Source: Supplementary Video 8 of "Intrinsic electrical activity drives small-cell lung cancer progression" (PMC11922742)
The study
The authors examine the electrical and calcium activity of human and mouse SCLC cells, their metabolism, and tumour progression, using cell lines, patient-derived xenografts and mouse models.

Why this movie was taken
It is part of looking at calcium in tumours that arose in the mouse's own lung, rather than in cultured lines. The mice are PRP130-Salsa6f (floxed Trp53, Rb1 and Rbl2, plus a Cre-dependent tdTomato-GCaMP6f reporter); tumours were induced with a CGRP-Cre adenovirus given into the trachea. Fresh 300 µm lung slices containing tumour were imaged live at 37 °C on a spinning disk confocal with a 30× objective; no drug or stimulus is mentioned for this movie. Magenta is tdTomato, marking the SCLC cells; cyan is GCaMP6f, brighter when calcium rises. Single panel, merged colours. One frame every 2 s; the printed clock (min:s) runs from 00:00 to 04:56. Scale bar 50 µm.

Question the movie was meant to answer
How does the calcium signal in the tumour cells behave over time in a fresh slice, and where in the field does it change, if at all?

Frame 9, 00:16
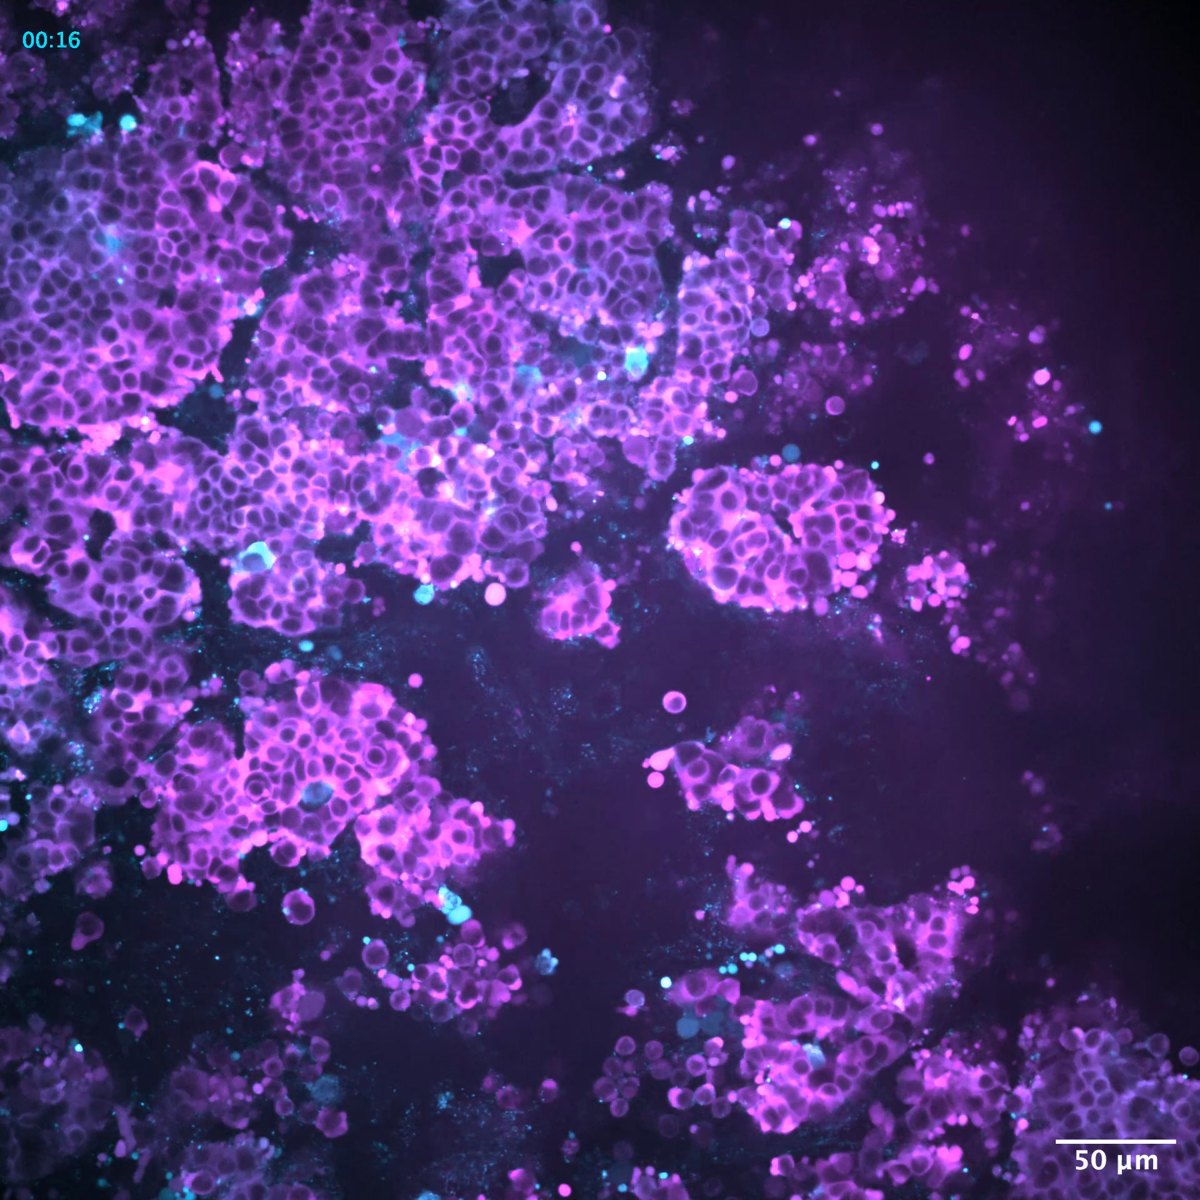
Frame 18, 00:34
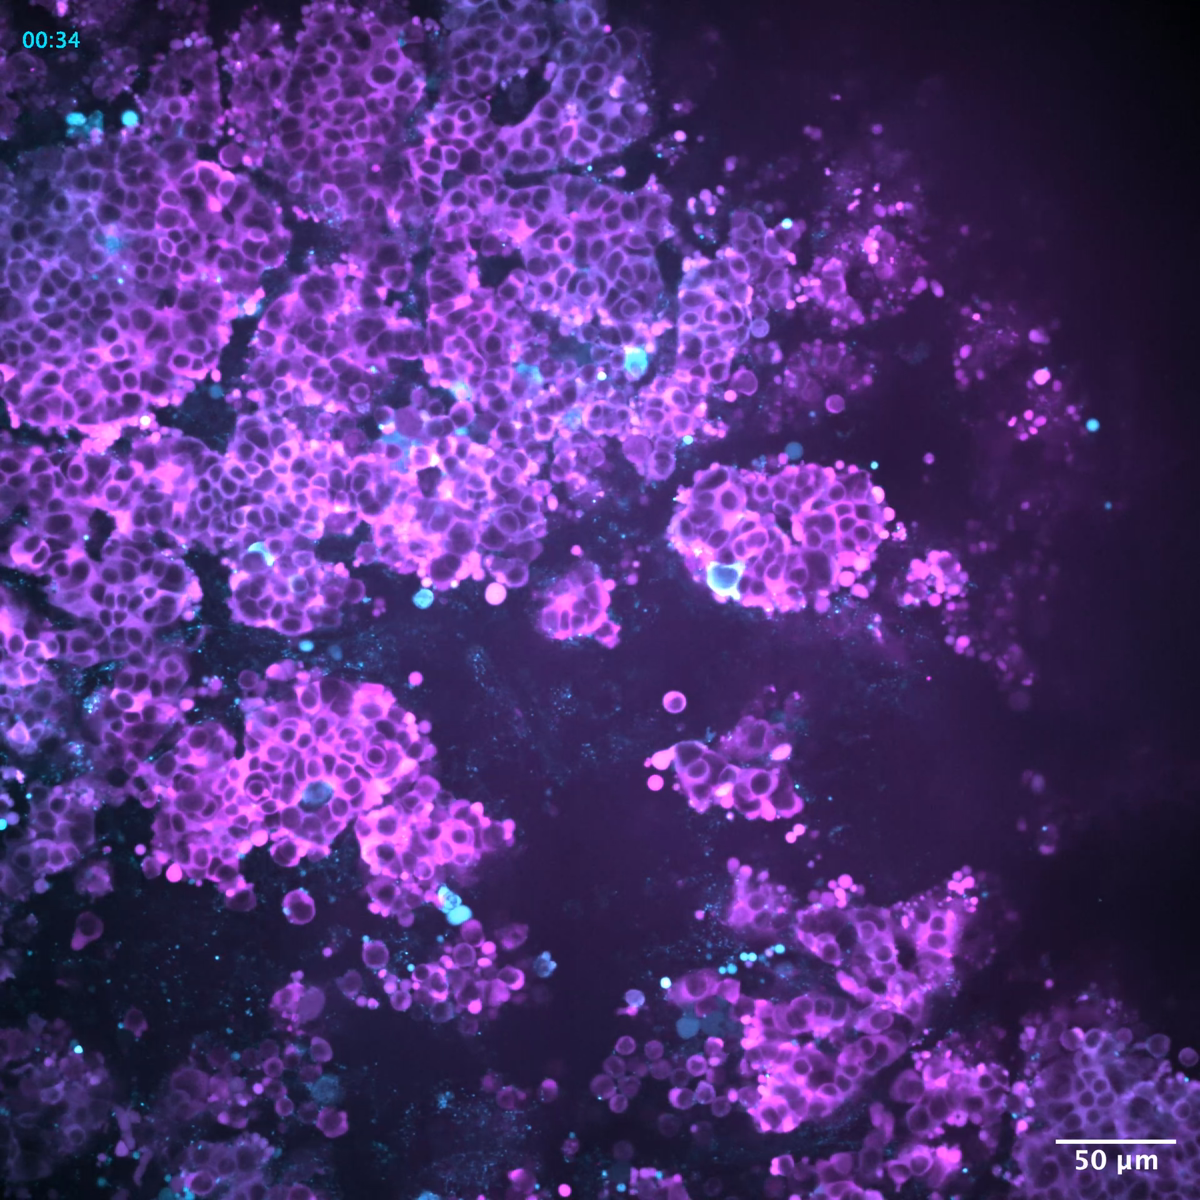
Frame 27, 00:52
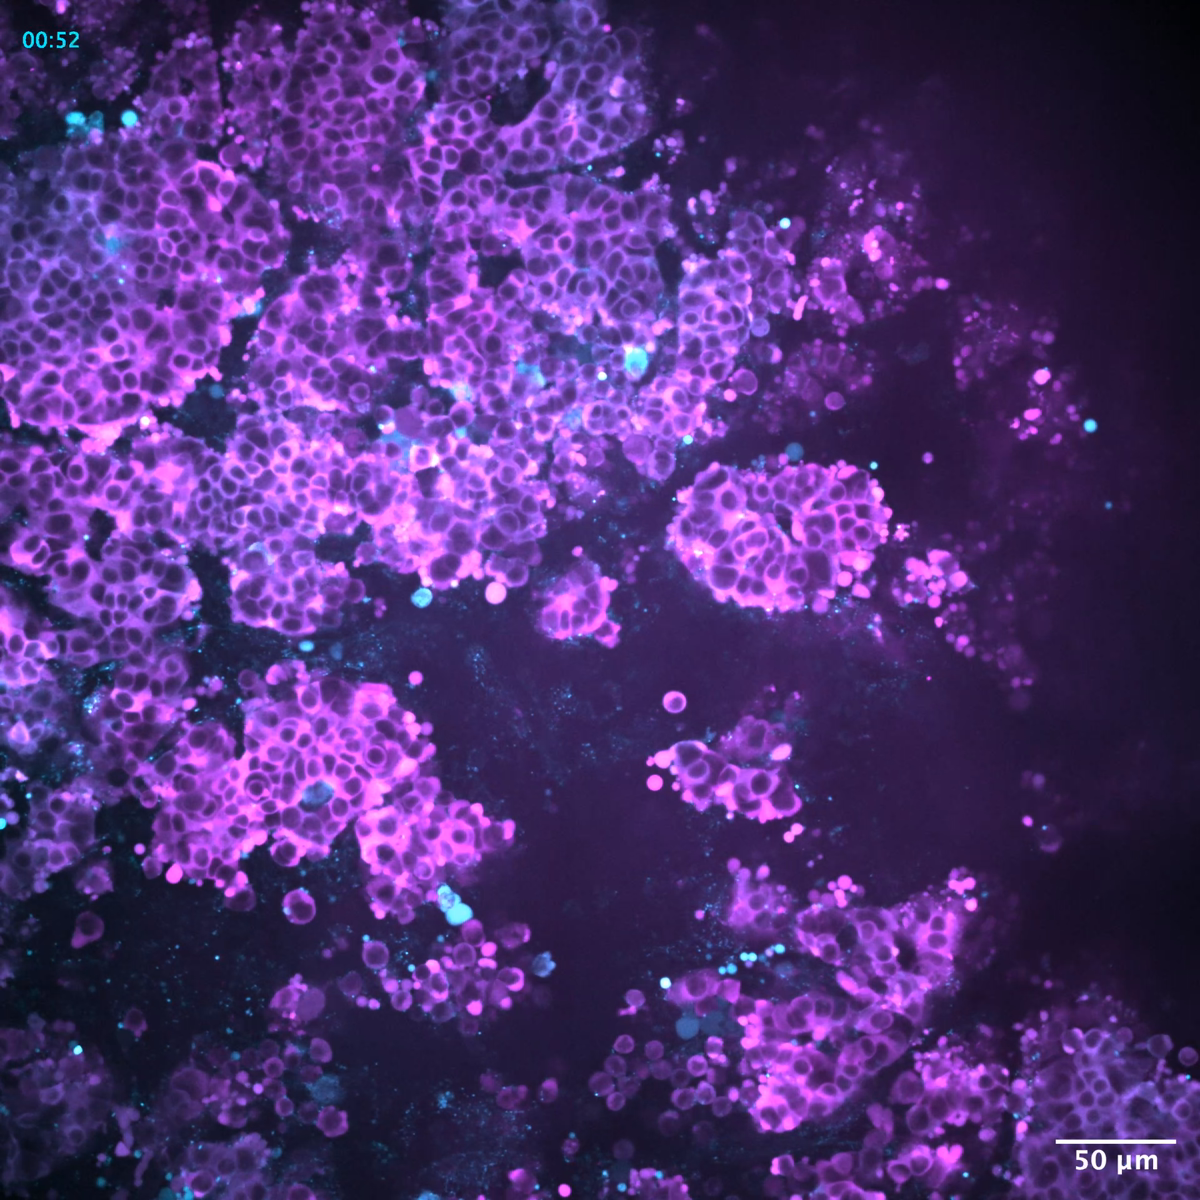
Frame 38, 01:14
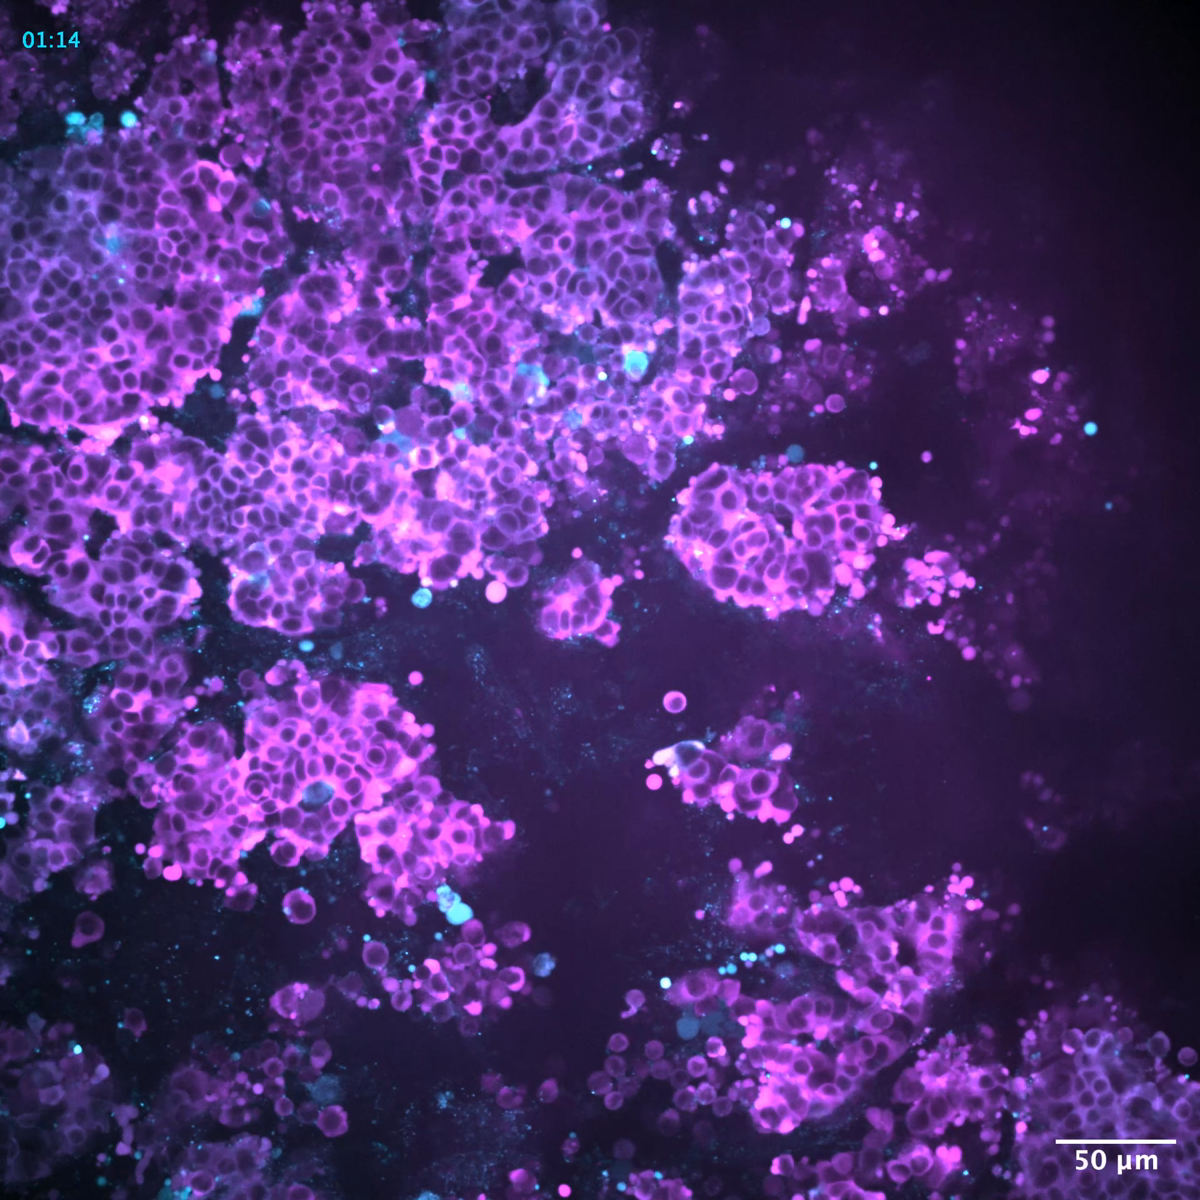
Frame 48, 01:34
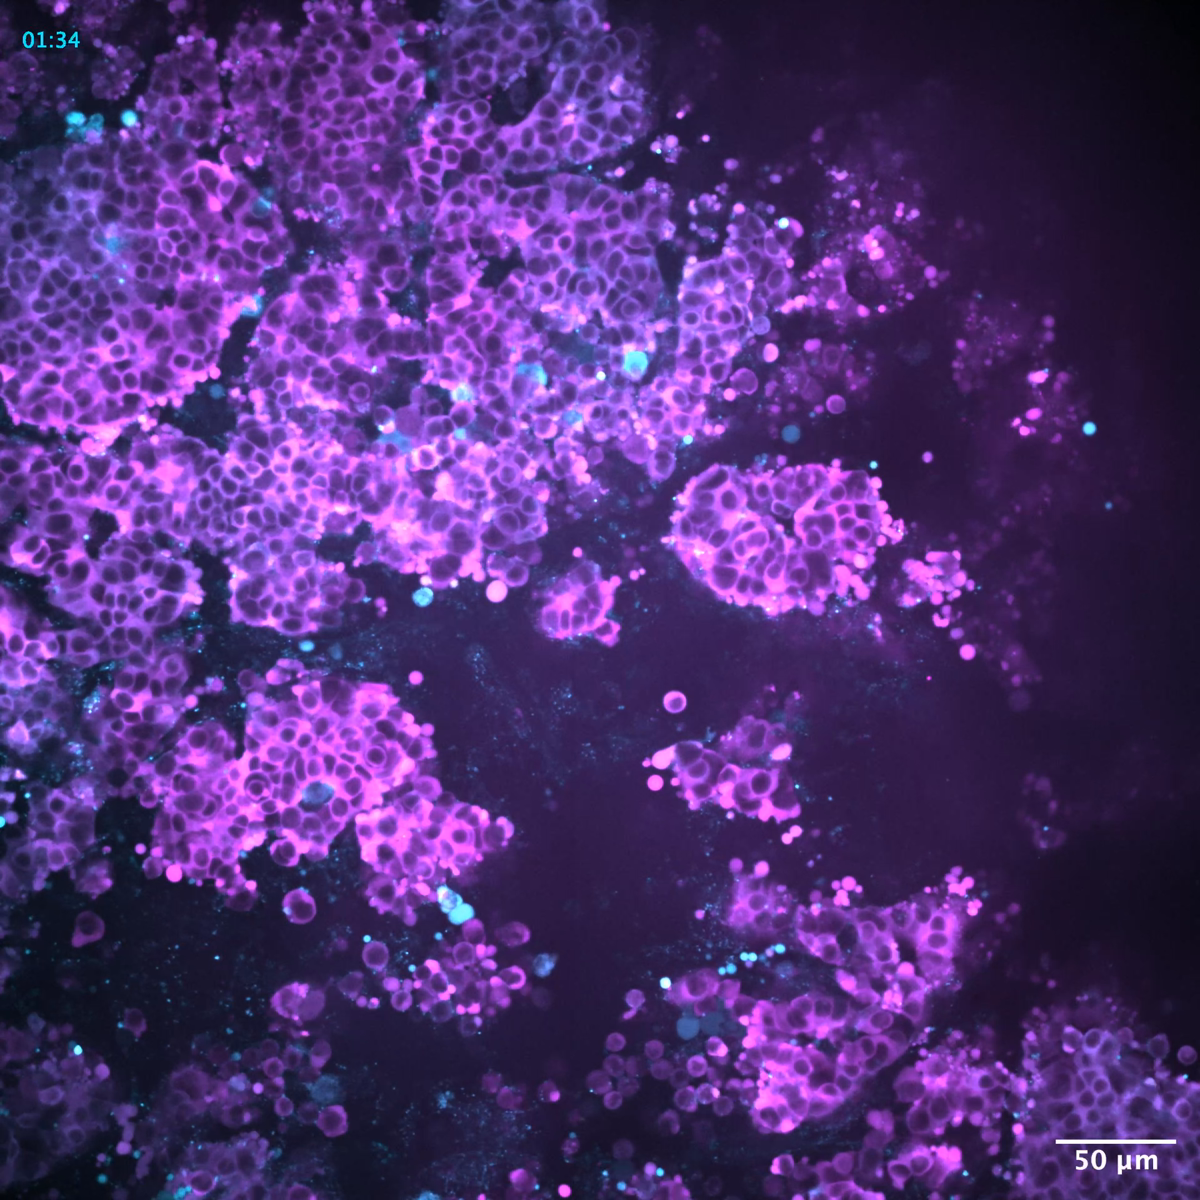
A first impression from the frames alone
Different repeat firers return after a similar interval of about 65-85 s, each at its own phase. The event times in the notes suggest a shared slow timescale that the notes did not point out. The rosette cleft site rises at about 00:58, 02:15 and weakly at 03:32, so its intervals are about 77 s. One central main-mass cell fires at 00:30, 01:46 and 03:06 (76 and 80 s). A crescent-nest cell fires at 01:14, 02:22 and 03:42 (68 and 80 s). The round cell has intervals of about 66, 82 and 68 s within a longer series. The phases differ, so one shared disturbance such as a heater cycle or focus shift is an unlikely cause. Inference: each cell may carry its own slow pacemaker or recovery process, for example store refilling, calcium-activated potassium current or a metabolic oscillation. Evidence against a strict rhythm: the round cell also has intervals of 18 s and about 46 s, the cleft site shows no recorded event near 04:49, and each cell gives only two to five intervals, chosen after the fact. A refractory minimum with random firing is also possible.

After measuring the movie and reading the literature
Repeat calcium flashes, but no proven clock
In one slice of mouse lung tumour, 11 of 46 flashing sites flashed three or more times in five minutes, spaced more evenly than pure chance, but only 2 of those 11 kept every interval between 65 and 85 seconds, so a shared 75-second clock is not shown.

What is missing comes first. The movie has no drug, no second slice and only five minutes, so no cause for the timing can be tested, and I did not fit a soft recovery model or give the cultured movies a recovery-time null.

A few sites in this slice do flash repeatedly. The named flashes are calcium signals: green rises for a few frames while red stays flat or dips, and the field barely moves. Three of the reader's four series hold: cleft 78 and 76 s, nest cell 68 and 80 s, round cell 18, 66, 82, 68 and 46 s. The central cell does not: it fires at frames 16, 54, 83, 94 and 123, giving 76, 58, 22 and 58 s.

A field-wide search found 46 sites and 92 events. Eleven of 46 sites fired three or more times, and 2 of these 11 kept every interval within 65-85 s. Any site firing three times at random in 296 s already has a median interval of 71 s, so the number alone is weak evidence. The band is enriched, 14 of 46 intervals against 11% expected, but without the reader's own cells p runs from 0.017 to 0.16; the best window has look-elsewhere p 0.03.

Spacing is more even than chance with 14 s recovery (CV 0.28 against 0.48, p 0.001), and is matched by 32-38 s recovery plus chance. Shuffling intervals between sites changes little (p 0.12), so private clocks are not shown. Against my reading, 5 of 46 intervals are shorter than 32 s, and the band excess survives the 38 s null (p 0.009) with the reader's cells kept.

Independent phases are not shown. Events crowd around frames 11-20 and 81-90 and sites coincide more than controls in three of four distance bins, though no period survives correction. No focus or motion cycle was seen.

In cultured cells, Video 1 is also more even than a uniform null (20 repeat sites) and Video 2 only slightly (28 sites); neither has a clock.

The paper plots active fractions and mean frequencies, and in what I read no slice intervals. Recovery plus chance is described in other cells. What is new is a small interval count in one SCLC slice. I put recovery plus chance at about 60%, shared modulation 15%, a pacemaker 12%. The mechanism of any recovery is untested.

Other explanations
1. Slow pacemaker near 75 s in some cells (about 12%). For: 160,710 gives 80/74/70, cleft 78/76, nest cell 68/80; window p 0.03; 5 of 11 sites have CV at or below 0.13. Against: 9 of 11 repeat sites have intervals outside the band, e.g. 18, 22, 24, 46, 198 s; without the reader's cells significance is lost in most settings and after removing doubtful sites too (p 0.07 and 0.21). 
2. Shared slow modulation: diffusing transmitter, temperature or light onset (about 15%). For: 12 events in frames 11-20 and 81-90 against 3-9 in the other bins; coincidence excess in 3 of 4 distance bins. Against: corrected phase p 0.19; no focus or motion cycle. Global green does carry slow power (25% at 134 s, 18% at 67 s), which neither proves nor excludes it. 
3. Poisson firing plus after-the-fact selection (about 10%). For; fraction test weak without reader's cells. Against: CV p 0.001, and 0.036 in the smallest set of 6 repeat sites. 
4. Motion, focus, bleaching or blebs (about 3% for named sites). Against: no matching red rise. Some secondary sites lie in moving debris, and random tumour sites gave 15 events in 124.

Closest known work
Nearest opened paper: PMC2917103, calcium spikes as random sequences with nucleation followed by a deterministic refractory time and intervals of tens of seconds. Same: recovery plus chance. Differs: modelled IP3-receptor release compared with astrocytes. PMC10754692 (opened): absolute refractory period and store depletion make spiking more regular, compared with stimulated HEK cells; same candidate mechanism, other cells. PMC11922742 (opened): same movie, mean frequencies, no intervals. PMC3893197 (abstract listing only): slow calcium oscillations in striatal slices. Hausmann et al. 2023 (rhythmic glioma networks): seen only as a citation in the peer review file, not found by search, not opened, so the comparison is not made. Left as new: interval statistics for 11 repeat sites in one autochthonous SCLC slice, a small new case.

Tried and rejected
Motion, focus or codec jumps as the source of the named flashes: rejected. Central cell at 76/80 s: rejected. Private periods: shuffle p 0.12, not supported. Common phase: corrected p 0.19, not shown, but independent phases not shown either. First run on cultured movies failed, rerun in a check. Correction to my first draft: the two sites removed in the a check check were (98,136) and (102,706), with red 122 and 100; the lowest-red repeat site, (52,200) with red 57, was kept, so one of the 11 may not be a tumour cell. Without the two, 9 repeat sites give CV 0.28, p 0.009 at 14 s and 0.22 at 32 s dead time. Limits: 8-bit merged display, circular sites seeded on visible events, no full segmentation, one slice, 41-frame baseline, p values uncorrected unless stated; no dead-time null for the cultured movies and no soft-recovery fit.

